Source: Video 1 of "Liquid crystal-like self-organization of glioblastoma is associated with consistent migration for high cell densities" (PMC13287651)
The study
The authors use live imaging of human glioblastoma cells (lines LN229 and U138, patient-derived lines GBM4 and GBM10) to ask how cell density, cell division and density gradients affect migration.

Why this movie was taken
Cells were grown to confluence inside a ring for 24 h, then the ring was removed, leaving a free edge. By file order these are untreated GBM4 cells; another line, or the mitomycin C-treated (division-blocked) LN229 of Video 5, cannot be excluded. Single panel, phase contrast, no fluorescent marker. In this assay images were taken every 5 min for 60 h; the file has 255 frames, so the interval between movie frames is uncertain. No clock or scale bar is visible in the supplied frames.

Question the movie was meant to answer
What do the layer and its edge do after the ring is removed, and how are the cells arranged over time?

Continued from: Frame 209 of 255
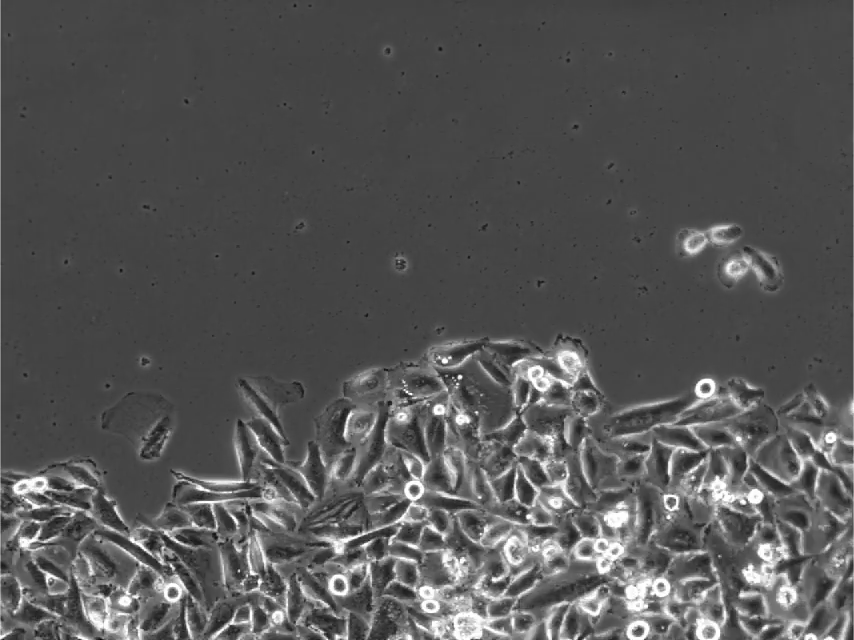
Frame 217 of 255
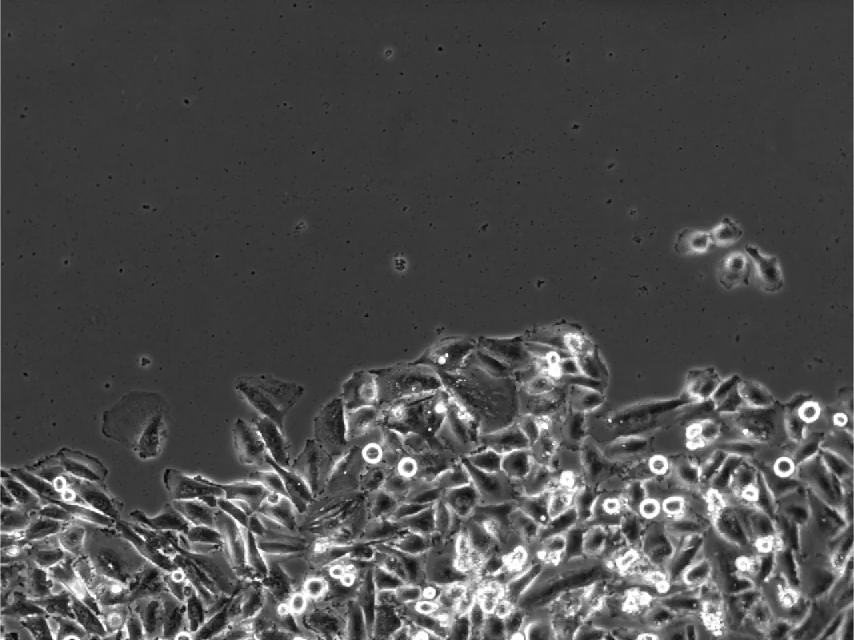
Mitosis now spreads into a cluster just behind the tangential row, while the edge cell that rounded up earlier finishes and rejoins it. That cell stays spherical through about frame 211, is lobed by 212 and re-spreads into the margin by 217, confirming the suspected mitosis. The long spindle beside it hardly turns, so alignment survives the whole division cycle of a neighbour.

Behind it, two neighbours round up around frames 213–214. One is already a lobed pair, while the other stays spherical. A large cell at the right edge also rounds up within about a frame and stays so. Other rounded cells persist longer without splitting, so not every one can be counted as a division.

The place where the breakout leader stalled, now the bulge's right shoulder, is moving again. Neighbours have closed in around the leader's position, and a ruffled cell there flattens into a broad lamella, gaining a fraction of a cell length. Sheet cells are thus advancing together where one cell alone failed. The finger left of the bulge broadens at its tip without advancing. The isolated daughters become more angular but remain together, so re-spreading has not yet produced dispersal.

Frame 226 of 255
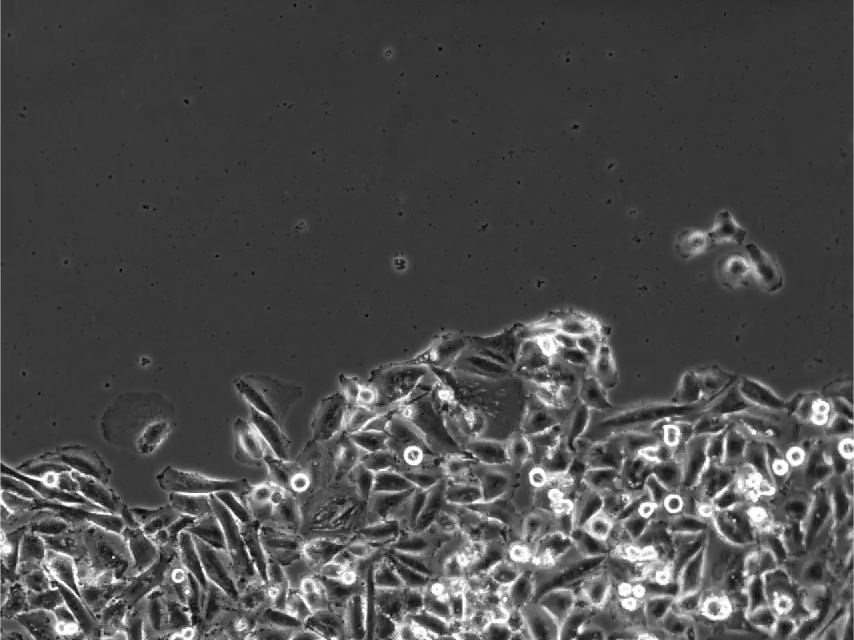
Several suspected mitoses now resolve as divisions, and daughters differ in how quickly they regain their grip. The large right-edge sphere becomes blebbed and lobed around frame 220, then settles as a joined pair. Two spheres behind the tangential row lobe by 219. One's daughters are flattening by 226, while the other's move apart but stay compact, probably because their adhesions are slower to re-form. On the bulge's left flank, a spread cell completes the fastest cycle here: spherical by 219, paired by 223 and flattening by 226. At the base of the finger, a newly rounded cell is still undivided.

The bulge's right shoulder gains some ground as small cells spread and pack there, so division may contribute locally, although lamellipodial protrusion could suffice. Below it, the long tangential spindle thins but keeps its orientation through these neighbouring divisions. The detached left fan condenses its body at the rear under a broad lamella without travelling, and the four isolated daughters remain clustered despite free space.

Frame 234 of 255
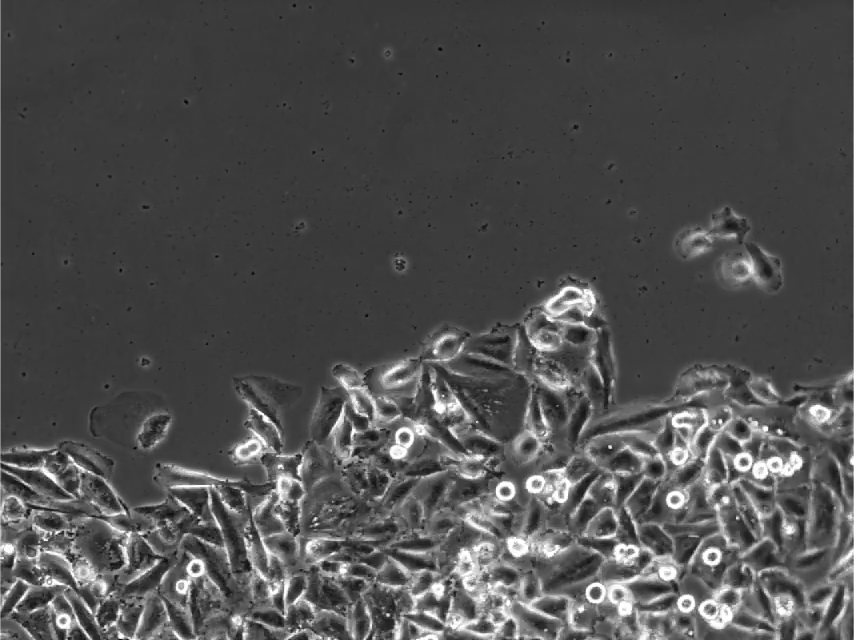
The bulge's right shoulder is becoming a short finger, the clearest local advance in several notes. Its crown gains a fraction of a cell length. The small cells there first form an arch, then bunch into a thick, contracted tip with only a narrow ruffled fringe ahead. Behind the tip the cells look more spread than packed, so traction probably contributes more than division-driven crowding, though this remains indirect. An oval flank cell stretches within about a frame into a steep spindle that follows the lengthening flank; boundary alignment and tension from the tip would both produce this.

The finger to the left keeps dividing instead of advancing. Its base cell elongates by 229 and its daughters begin flattening, while a cell at its rear is spherical by 227 and lobed by 233. A bulge sphere resolves into a pair, but another behind the tangential row stays round throughout, with its fate unclear. The long tangential spindle holds its orientation. The detached fan shifts its lamella sideways while its body stays put, and the isolated daughters remain clustered.

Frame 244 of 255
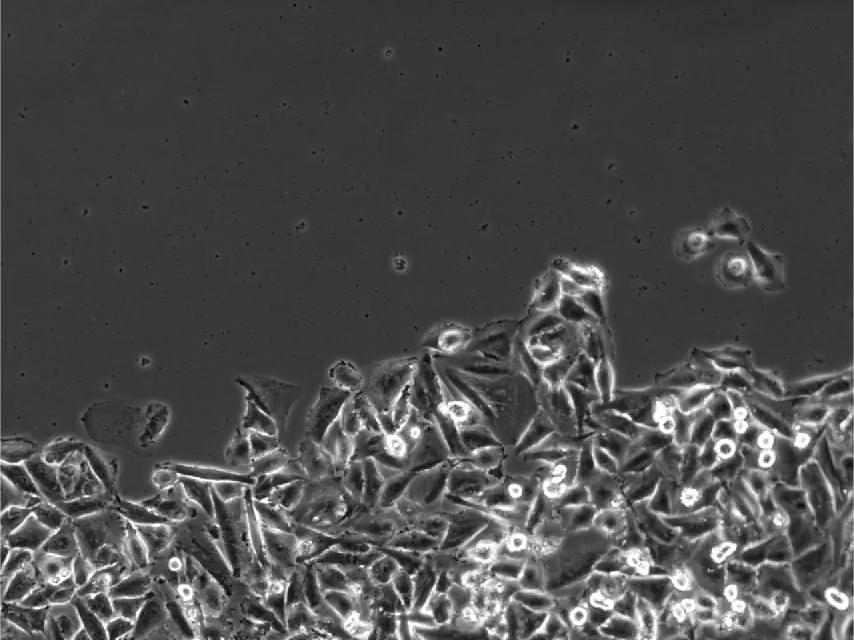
The right-shoulder finger is now lengthening because its contracted tip cells spread again. The bright tip body flattens by about frame 239 and small polygonal cells fill a steep-sided column, gaining another fraction of a cell length. The tip was therefore pausing, perhaps in late mitosis, rather than collapsing. Spindles still follow its right flank, so alignment tracks the new boundary.

To its right, the long tangential spindle finally gives way. It holds through frame 239, thins to a strand by 241–242 and is replaced by shorter oblique cells by 244, probably after losing adhesion at one end. Farther along, the ruffled edge cell elongates as the margin bows slightly outward.

The long-lasting sphere behind this row develops a rough, blebbed surface from 242 without splitting, favouring death or failed mitosis. Nearby, another sphere becomes a pair by 236–237 but its daughters stay compact. The left finger's daughters flatten into its base without advancing it, and the detached fan and isolated daughters barely travel.

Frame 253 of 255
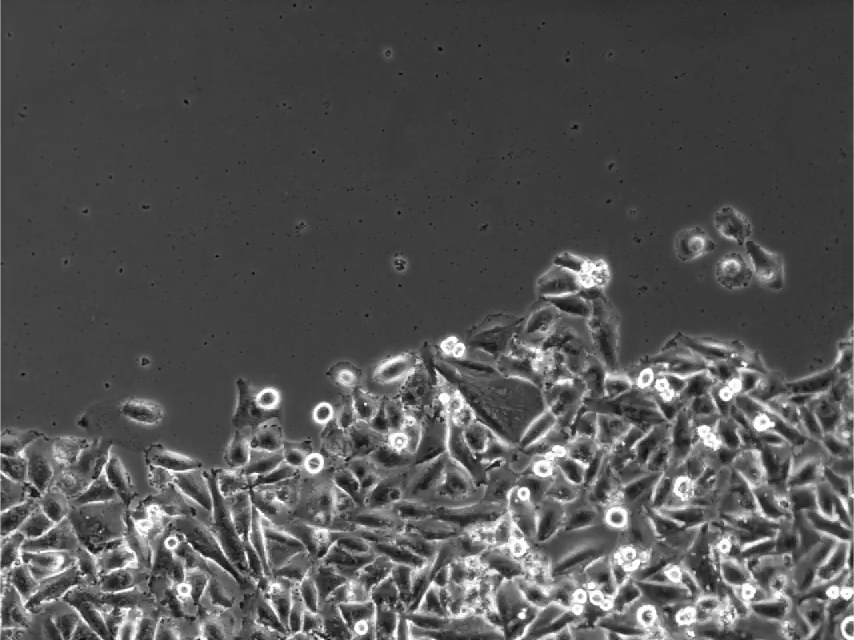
Mitosis now interrupts the fronts just as one of them was lengthening. The right-shoulder finger's tip cell shortens at 245, is spherical by 247 and stays smooth through 251; by 253 its place is taken by a blebbed clump. Cytokinesis is possible, but a granular, blebbed body was already attached beside this cell before it rounded up, so the clump may be the two together, and no daughters can be told apart. The tip gains almost nothing and the column below it narrows, fitting loss of traction at its front.

The bulge's crown cell divides more clearly: spherical by 247, paired by 250–251. At the left finger, the fan-shaped cell holds its lamella through 250, then retracts and is spherical by 252. Two neighbours are also spherical, one since 249. These three are probably mitotic, but none has split.

Boundary alignment loses another long element as the spindle along the left margin shortens abruptly after 251. Behind the right edge, one sphere lobes by 249 while an older pair flattens by 247; the rough, long-lasting sphere still does not re-spread, keeping death or failed mitosis likely. The detached fan's body narrows without clear travel, and the isolated daughters remain clustered.

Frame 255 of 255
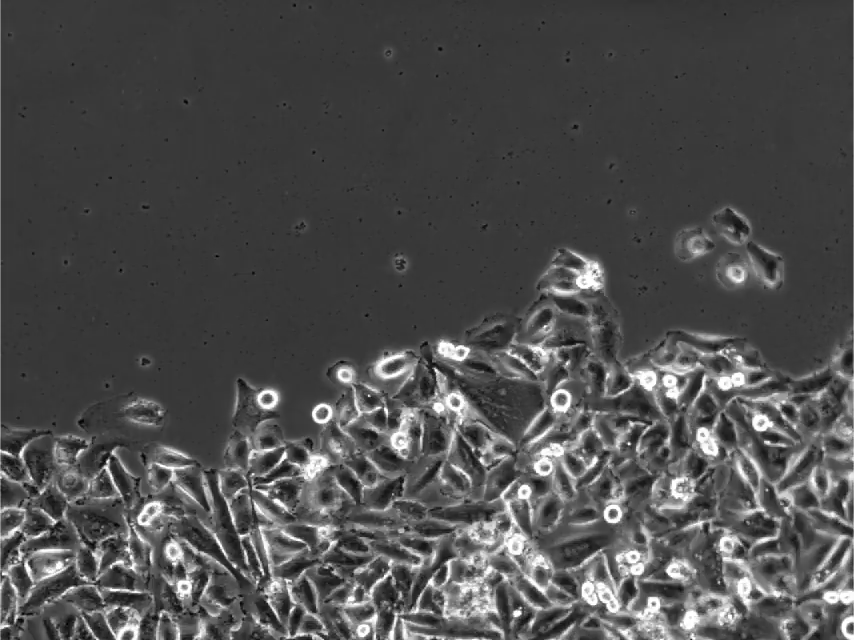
Mitosis keeps moving through the front as the movie ends, and the margin holds still. At the left finger, one of the three spheres turns into a blebbed, lobed clump between 254 and 255, fitting sudden cytokinesis after a metaphase wait; the other two stay round. At the right-shoulder finger, the tip shows a small rounded body beside a blebbed one, but the blebbed body was there before the tip cell rounded up, so division of that cell remains unproven. The crown pair also stays compact. Two more cells round up: one beside the large flat cell of the bulge by 254, and one below the shoulder finger within a single frame, probably entering mitosis. Deeper in, a blebbed clump resolves into a tight pair, while the rough, long-lasting sphere still does not re-spread.

One isolated daughter draws its body into a brighter mound, yet the four remain clustered. By the end, the whole margin has advanced, mostly by two to three cell lengths and by four or more at the shoulder finger, and spindles align only in local patches and along the edge. Division repeatedly interrupts protrusion, but its net effect on migration cannot be judged without a division-blocked comparison.

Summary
Glioblastoma cells at the released margin push lamellipodia onto bare substrate. Contact probably suppresses protrusion behind them, while adhesion and contractility convert some protrusions into travel. Times assume the file spans 60 h (about 14 min per frame).

By frame 33 (8 h) the straight edge is scalloped and a front-row cell has already divided (16–28). By frame 98 (23 h) a central bulge has formed and spindles line much of its right-hand margin. From about 98 to 156 (23–37 h) a leader breaks out, with stretched followers by 130; it contracts between 168 and 173 (40–41 h), re-spreads without dividing by 183 (43 h), then stalls. Neighbours close in around it, and from about 209 to 244 (49–57 h) a multicellular finger grows from that same place, gaining about one and a half cell lengths until its tip cell rounds up.

Cells divide throughout, in the sheet, front row and open space, briefly losing traction each time. From first to last frame most of the margin advances roughly two to three cell lengths, the finger four or more.

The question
This movie answers partly. After ring removal, the layer stays largely connected and advances slowly and unevenly; frames 1, 98, 183, 226 and 255 show this well. Broad lamellipodia often fail to give travel. The single-cell breakout stalls (156–183), but the sheet later advances from the same site. Near the free edge, cells lie preferentially along it from the first frame onward, while deeper cells show little such preference late in the movie; escaping leaders (130–156) and loss of elongated cells (241–253) disrupt this locally. A texture-based orientation index over a radius of about one cell length (1 is perfect order) falls from about 0.4 to 0.2, partly because rounded cells accumulate. In another exclusion movie of the study with long, parallel cells (U138 by file order) it stays at 0.8–0.9. Large-scale liquid crystal-like order therefore does not develop here; velocity and streams were not measured. The low order makes GBM4, described as self-organizing, doubtful; GBM10 would fit, but the line remains unconfirmed. Mitomycin C treatment is unlikely.

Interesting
1. Cells outside the sheet barely travel. The isolated pair becomes four clustered cells whose common centre moves less than a tenth of a cell length, and by 255 the sheet almost reaches the detached left fan. Neighbours may sustain outward polarity, though these cells could simply be less motile. Confidence is high for the observation, low for the cause. Test: track sparsely plated cells against edge cells, with and without sheet-conditioned medium.

2. Front cells repeatedly lose their lamellae at mitosis, and one leader's follower rounds up and divides (158–162). Division may limit finger persistence while also supplying cells. Confidence is moderate, because the main leader stalled without dividing. Test: ablate or arrest single tip cells, and compare finger growth under mitomycin C in the same line with a nuclear marker.

3. One cell behind the right edge is rounded from about 209, smoothly spherical from 222, rough from about 242, and never re-spreads by 255 (roughly 11 h), whereas another cell rounds, pairs and begins flattening within seven frames (219–226). This could be mitotic arrest or death. Confidence is low on which. Test: image H2B and a caspase reporter.

